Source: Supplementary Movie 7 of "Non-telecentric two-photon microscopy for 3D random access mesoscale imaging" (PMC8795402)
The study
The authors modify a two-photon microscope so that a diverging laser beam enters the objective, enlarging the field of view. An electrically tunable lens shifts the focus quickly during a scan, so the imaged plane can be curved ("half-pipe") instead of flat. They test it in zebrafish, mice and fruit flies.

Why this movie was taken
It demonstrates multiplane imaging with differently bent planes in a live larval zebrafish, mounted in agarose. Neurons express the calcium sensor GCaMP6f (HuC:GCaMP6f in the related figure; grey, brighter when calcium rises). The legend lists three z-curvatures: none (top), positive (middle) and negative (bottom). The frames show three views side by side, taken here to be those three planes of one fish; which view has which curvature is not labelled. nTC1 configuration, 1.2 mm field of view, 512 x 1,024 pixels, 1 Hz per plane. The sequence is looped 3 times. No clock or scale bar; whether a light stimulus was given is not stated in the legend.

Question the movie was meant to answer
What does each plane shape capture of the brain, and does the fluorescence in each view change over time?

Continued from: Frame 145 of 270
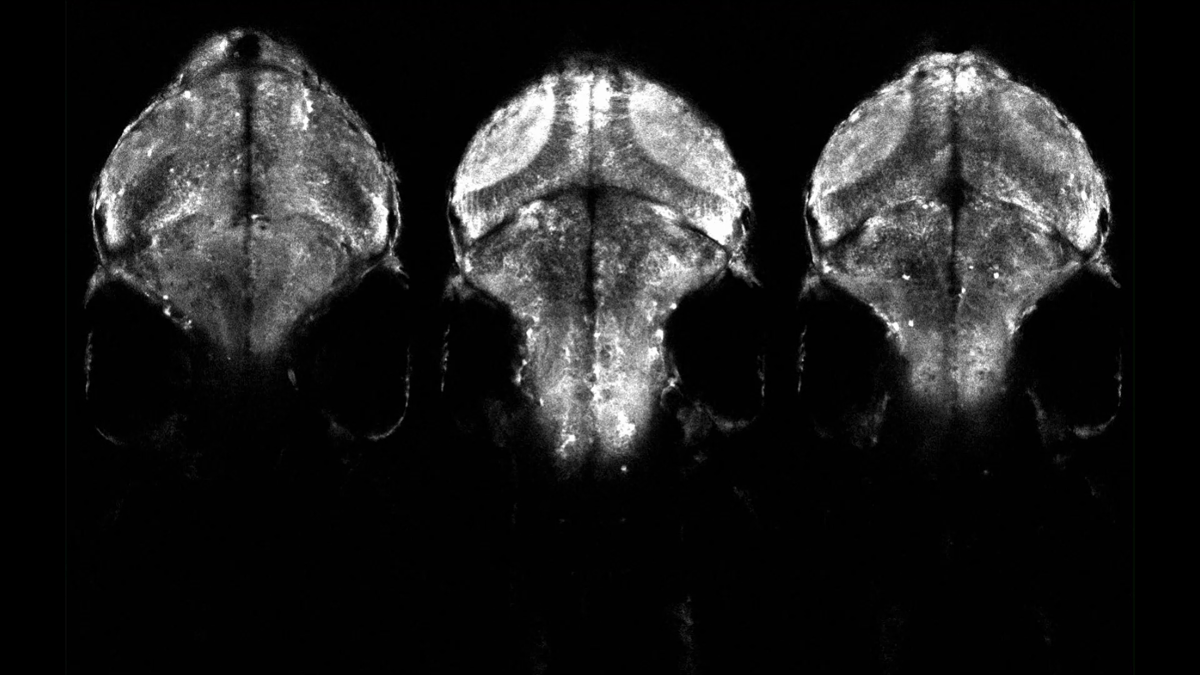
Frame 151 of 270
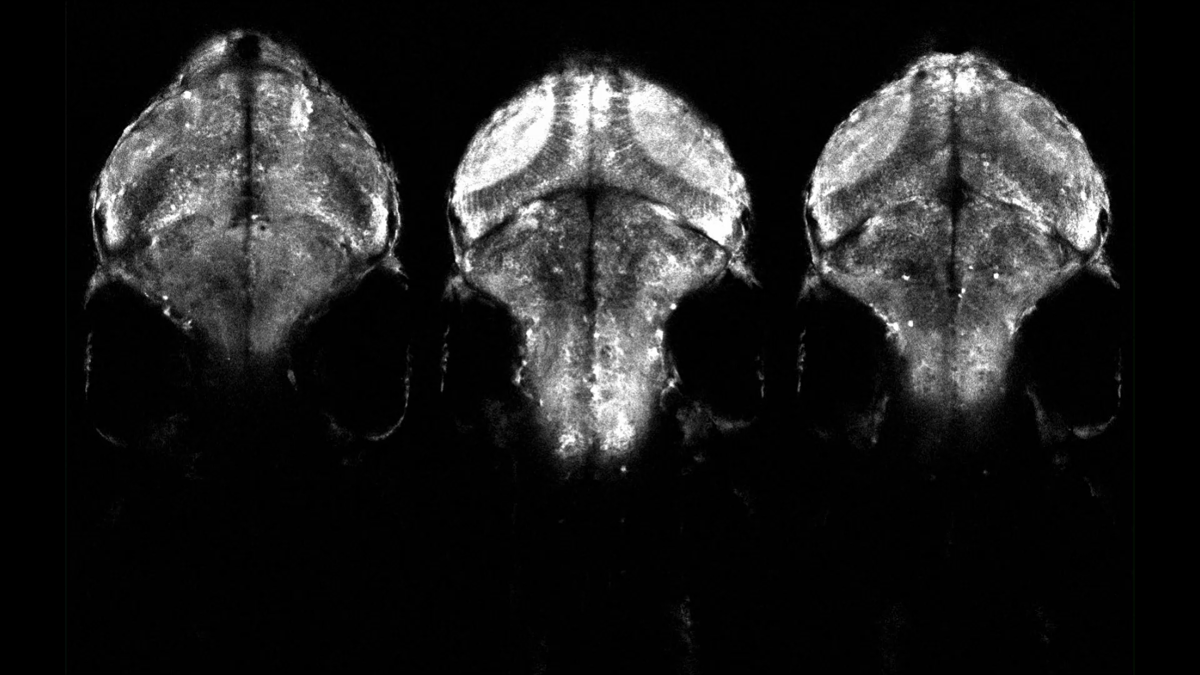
The recording ends at about frame 150 with the hindbrain calm and starts again at 151. In the last scan, at 148, the middle view's lateral bands are at baseline and the left view's faint tail has nearly gone. The cerebellar group gains a little in both the middle and right views, mostly in spots it lit before, so it may be entering another bout when the recording stops.

Frame 151 is the same image as frame 91, in all three views. The changes at this step, a dimmer cerebellar cluster, brighter cells at the rear of the hindbrain, a brighter tectal lobe and altered fine specks, are therefore the difference between the end and the beginning of the recording. They do not show new firing or a sudden shift of the tissue. The otic vesicle rims and brain outlines differ only by the slow drift accumulated over the recording, which is less than half a display pixel.

The comparison does show what changed over the whole recording: the tectal neuropil and the rear hindbrain cells were brighter at its start, and the cerebellar group was dimmer.

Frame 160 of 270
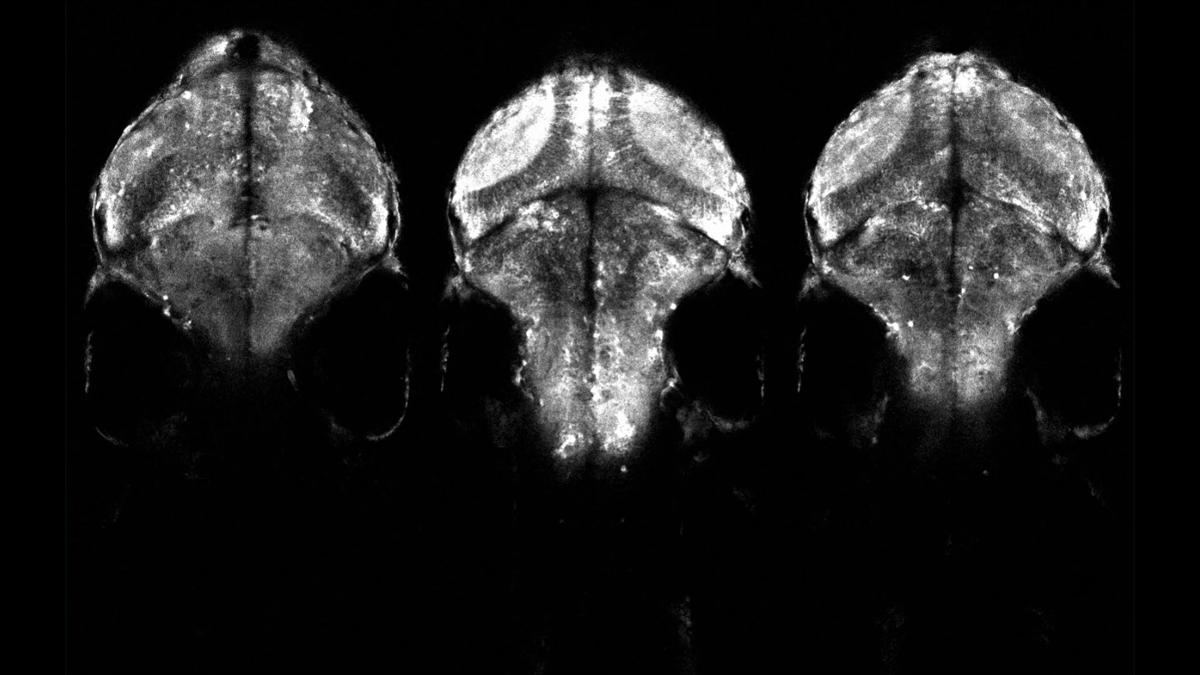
The rise of the one-sided cerebellar group is shown again. In the middle view its round cell bodies are faint at the restart, brighter by frame 157 and distinctly bright by 160, while the opposite half dims slightly. The right view regains bright spots and fine strands near the midline behind the same tectal boundary. These may be neurites or cells of the same population at another depth. Cells beside the midline on the opposite side brighten as well. The otic rims and brain outlines barely change over this interval, so repeated firing explains the rise better than a shift in depth.

These images are the same as frames 91 to 100, so this is one bout seen twice and adds nothing to the case for recurring bouts. The only independent return of the group is the weaker one near frames 133 to 139.

The bright patches at the rear of the hindbrain persist on both sides, varying from scan to scan. They outlast the brief hindbrain bursts, so they reflect either sustained firing or high sensor expression. The brighter tectal neuropil lobe dims slightly in the middle view, while the right view's neuropil rises a few percent.

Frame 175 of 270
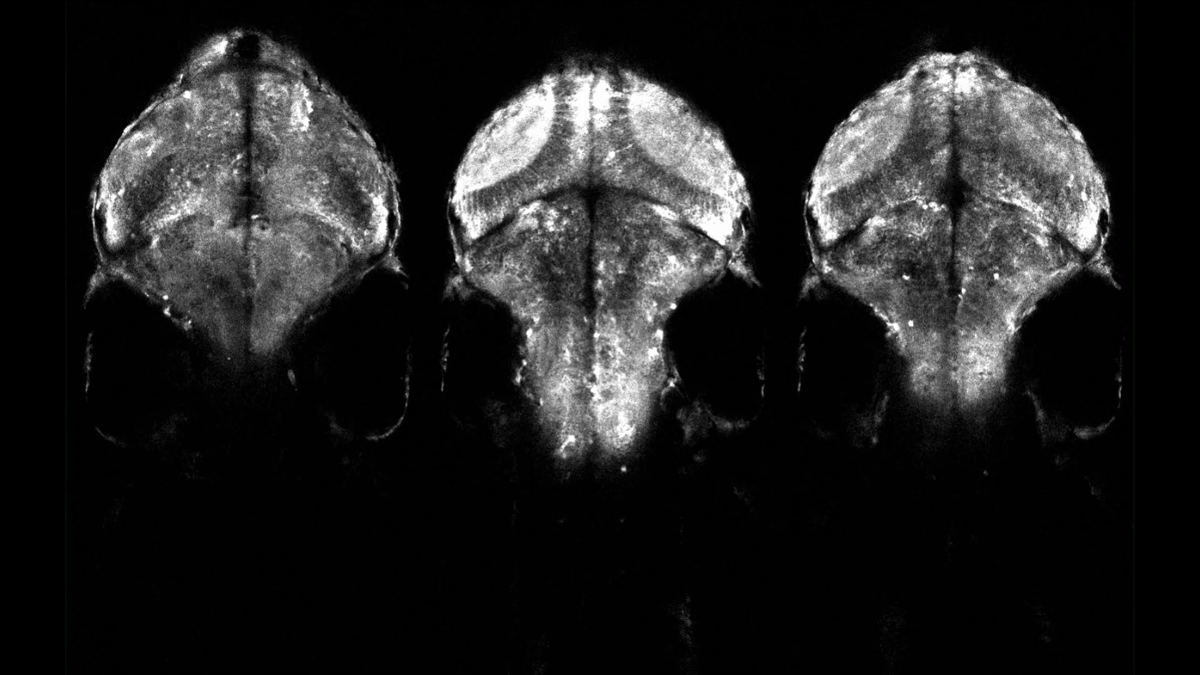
The first hindbrain burst begins again in this second pass. In the right view, the hindbrain on the side opposite the cerebellar cluster changes little until frame 174, then brightens in the scan at 175 from the outer cerebellar margin toward the rear, with a short streak along the cerebellum's front edge. The opposite margin does not rise. Cerebellum and hindbrain lighting up together suggests a shared drive. The brain is displaced slightly in this scan and plane, which fits a motor attempt, though no behaviour is recorded.

The cerebellar cluster does not quiet beforehand: its cell bodies in the middle view and the strands in the right view hold their raised signal up to the burst. The tectal neuropil is active too, with both lobes raised in the right view and a compact spot raised in the left view on the cluster's side; the right view's lobes begin to fall only in the last scan. The middle view's rear hindbrain cells weaken gradually, from falling activity or slow settling of the tissue. The left view shows no bands yet.

These are the same images as frames 100 to 115, so this is not a third recruitment.

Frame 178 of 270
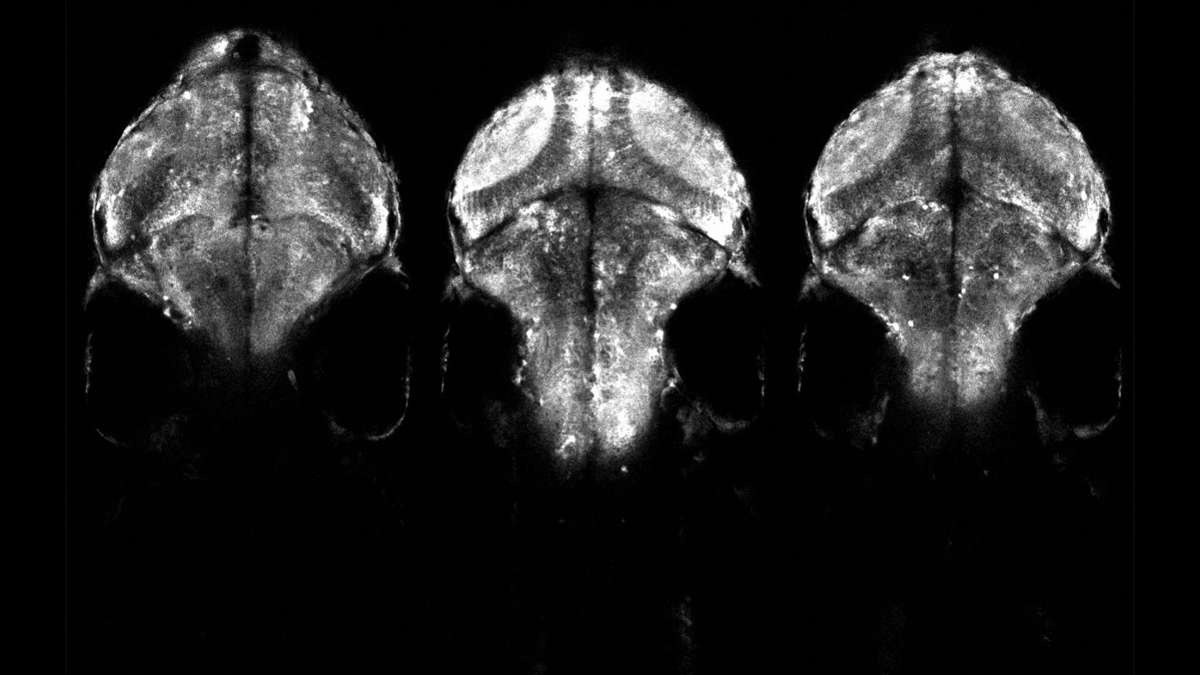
Hindbrain activity now appears on both sides of the left view's deep plane, where tissue along both lateral margins behind the tectal boundary brightens into elongated bands and a rounder patch emerges at the outer edge on the cerebellar cluster's side. Calcium probably rises across many neurites and fibres, because the bands are diffuse. In the middle view the lateral hindbrain rises on both sides, and the rear hindbrain brightens most on the side that led in the right view, whose own glow weakens. Steady tectal neuropil again argues against a laser change. The left view's brain is displaced slightly in this scan, as it would be if the animal tried to move.

The images are those of frames 115 to 118, so this is the first burst replayed and does not count as a third recruitment. The recording repeats every 60 frames, and within it only two clear hindbrain bursts occur, the one at 115 to 118 and the stronger one at 142. The order seen here, flat plane first, then deep and upward-curved planes, follows the likely scan order, so it need not mean that activity spreads through the brain.

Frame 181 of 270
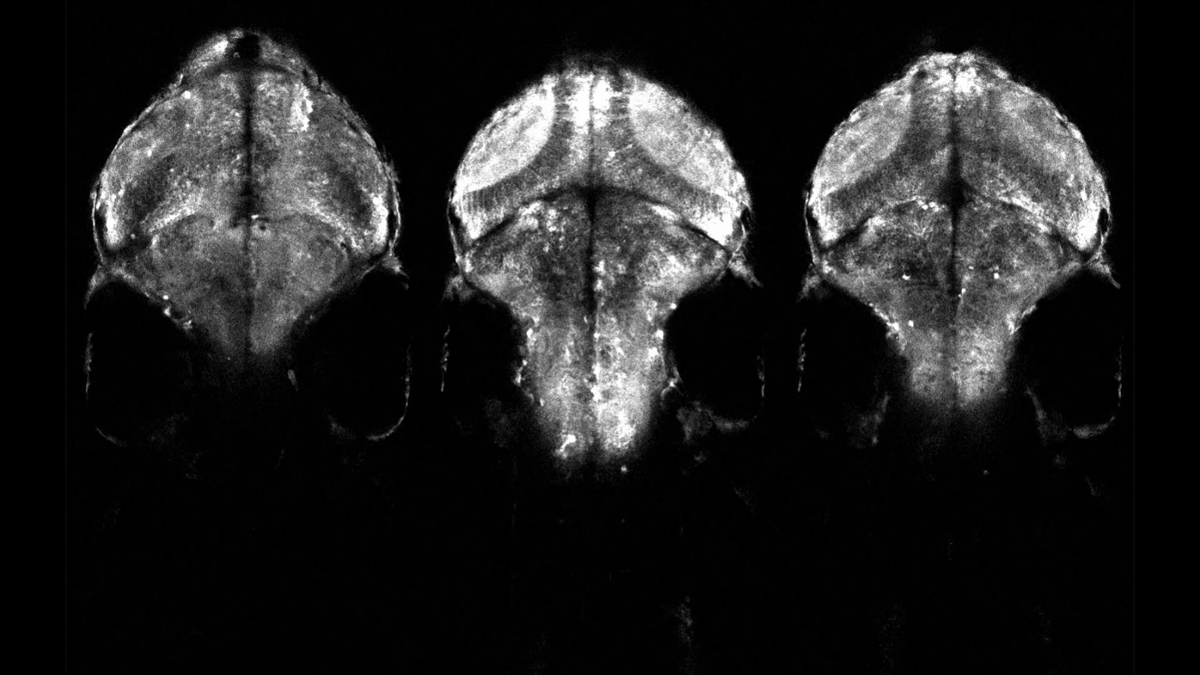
Hindbrain neurons are falling quiet after their brief bout, and calcium is probably being cleared from their processes. In the left view, the elongated bands along both lateral margins and the rounder patch at the outer edge fade into the surrounding tissue by the next scan. In the middle view, the rear hindbrain loses its diffuse haze, mostly on the brighter side, while compact spots remain. This fits a transient in neuropil or fibre tracts over cell bodies with steadier calcium or high sensor expression. The tectal neuropil barely changes, the right view's hindbrain dims only slightly, and the small dark gap beside the midline stays in place, so a laser drop or large depth shift is unlikely.

The cerebellar group and the midline cells opposite it are still bright, so they outlast the burst. The decline repeats frames 118 to 121, so it is the same burst replayed, not another bout.

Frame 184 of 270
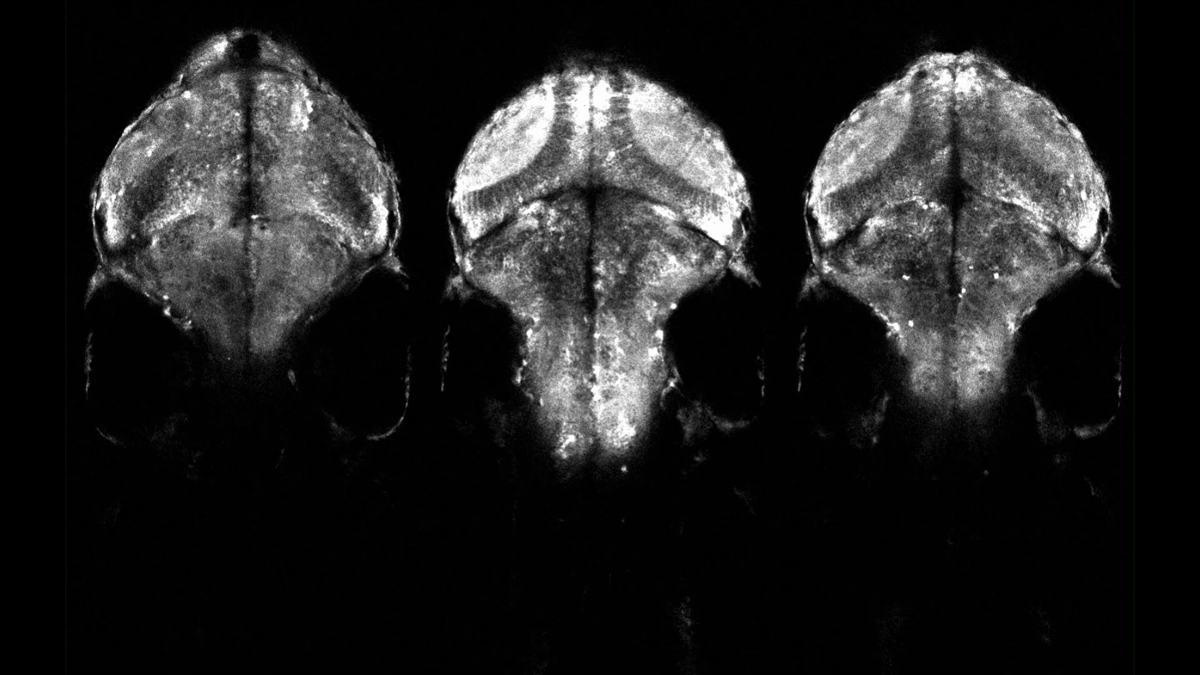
The cerebellar cluster is quieting as the hindbrain settles. In the middle view its cell bodies dim and become less distinct within one scan, and the right view's matching spots and strands fall with them. The cells beside the midline on the opposite side also dim from their peak. A joint fall in two planes fits firing that tapers off better than a focus change, and the otic rims and brain outlines hold still.

The tectal neuropil shows no rise. In the middle view the brighter lobe, on the cluster's side, is unchanged within the scan-to-scan variation, and the opposite lobe dims slightly, so there is no evidence of visual input here. The left view's midbrain patch fades a little, and its hindbrain bands do not return.

These are the images of frames 121 to 124 shown a second time.

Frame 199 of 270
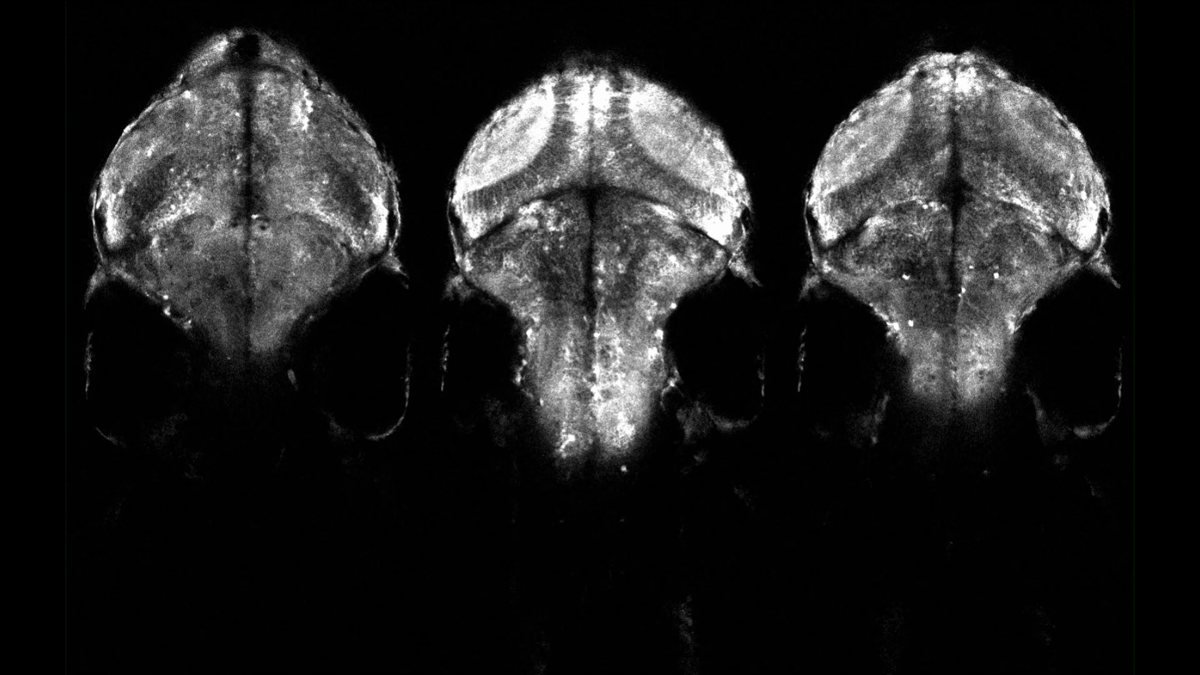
The cerebellar group is probably firing again while most of the brain stays near baseline. In the middle view its brightest cell bodies are dull around frames 187 to 191, regain contrast by about 194 to 197 and remain distinct at 199. The opposite half of the cerebellum gains no matching cluster, so the calcium rise is local. In the right view the matching spots recover a little earlier and then fade. A rise over several scans suggests repeated spiking that outpaces GCaMP6f decay, although a small focus change could sharpen the cells too.

At frame 187 the middle view's lateral hindbrain brightens weakly on both sides for one scan, next to the outer cerebellum, without any displacement of the brain. The tectal neuropil drifts down slightly in both lobes, giving no sign of sustained visual drive, and the left view's lateral bands stay absent.

These are the images of frames 124 to 139, so they add no independent bout.

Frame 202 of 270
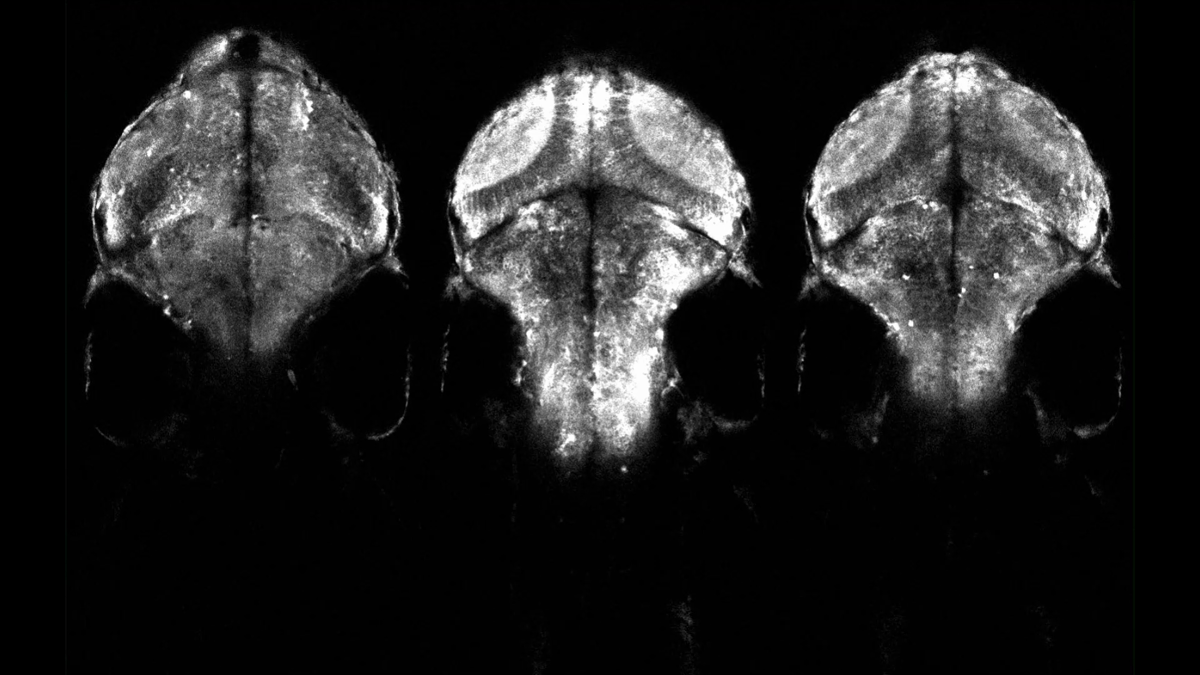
Lateral hindbrain neurons, or the fibres running beside them, take up calcium in a strong burst that involves both sides of the brain. In the middle view it is biased to the side opposite the cerebellar cluster: a broad longitudinal band brightens beside the otic vesicle within one scan, and a narrower streak appears on the other side. The outer cerebellum and adjoining hindbrain on the dominant side rise too, and a second short streak forms along the cerebellum's front edge. Round gaps beside the midline stay dark while the band glows smoothly, which fits activity mainly in neuropil or tracts. The cerebellar cluster and tectal neuropil barely change, arguing against a laser change.

In the right view the outer cerebellum and lateral hindbrain also brighten, here more strongly on the cluster's side. The dominant side therefore depends on the plane, or switched between the two scans. The left view shows no bands, perhaps because it was scanned first.

The middle view's brain is displaced slightly in this scan, which fits a motor attempt. The burst is the one from frame 142 replayed, so it is not further evidence for a recurring drive.

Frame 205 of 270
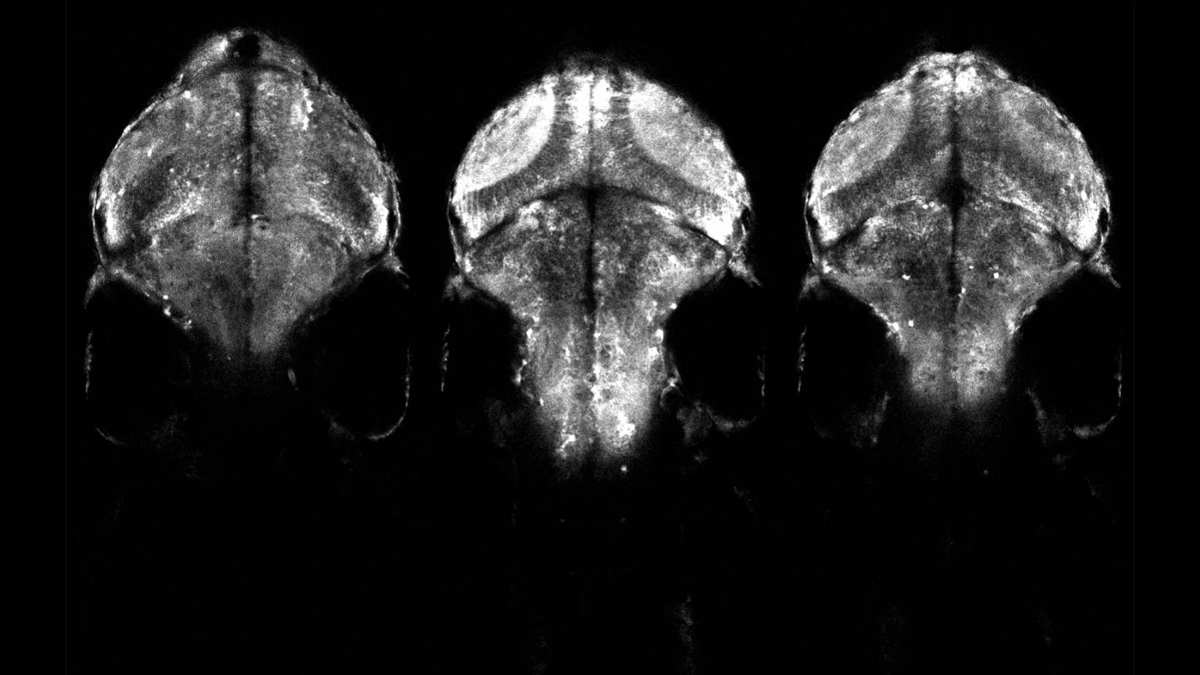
Calcium in the lateral hindbrain and outer cerebellum falls back together as their shared burst ends. In the middle view, the broad band beside the otic vesicle loses most of its signal by the next scan, along with the narrower streak on the other side. The outer streak along the cerebellum's front edge also fades, while the inner one, which had not risen, stays. The right view's glow drops on both sides too. This fits firing that stops quickly, followed by calcium clearance and GCaMP6f decay within one scan cycle.

The left view's lateral margins rise faintly as the other planes fall, probably the tail of the same burst reaching the deep plane's next scan. The dominant side of the middle view's hindbrain stays brighter, as it was before the burst, so that is mostly baseline. The compact rear cells return to their level before the burst. The cerebellar cluster and tectal neuropil hold steady, so a laser drop is unlikely.

The decline repeats frames 142 to 145. The idea of repeated, similarly timed bouts rests only on the bursts at 115 to 118 and at 142.

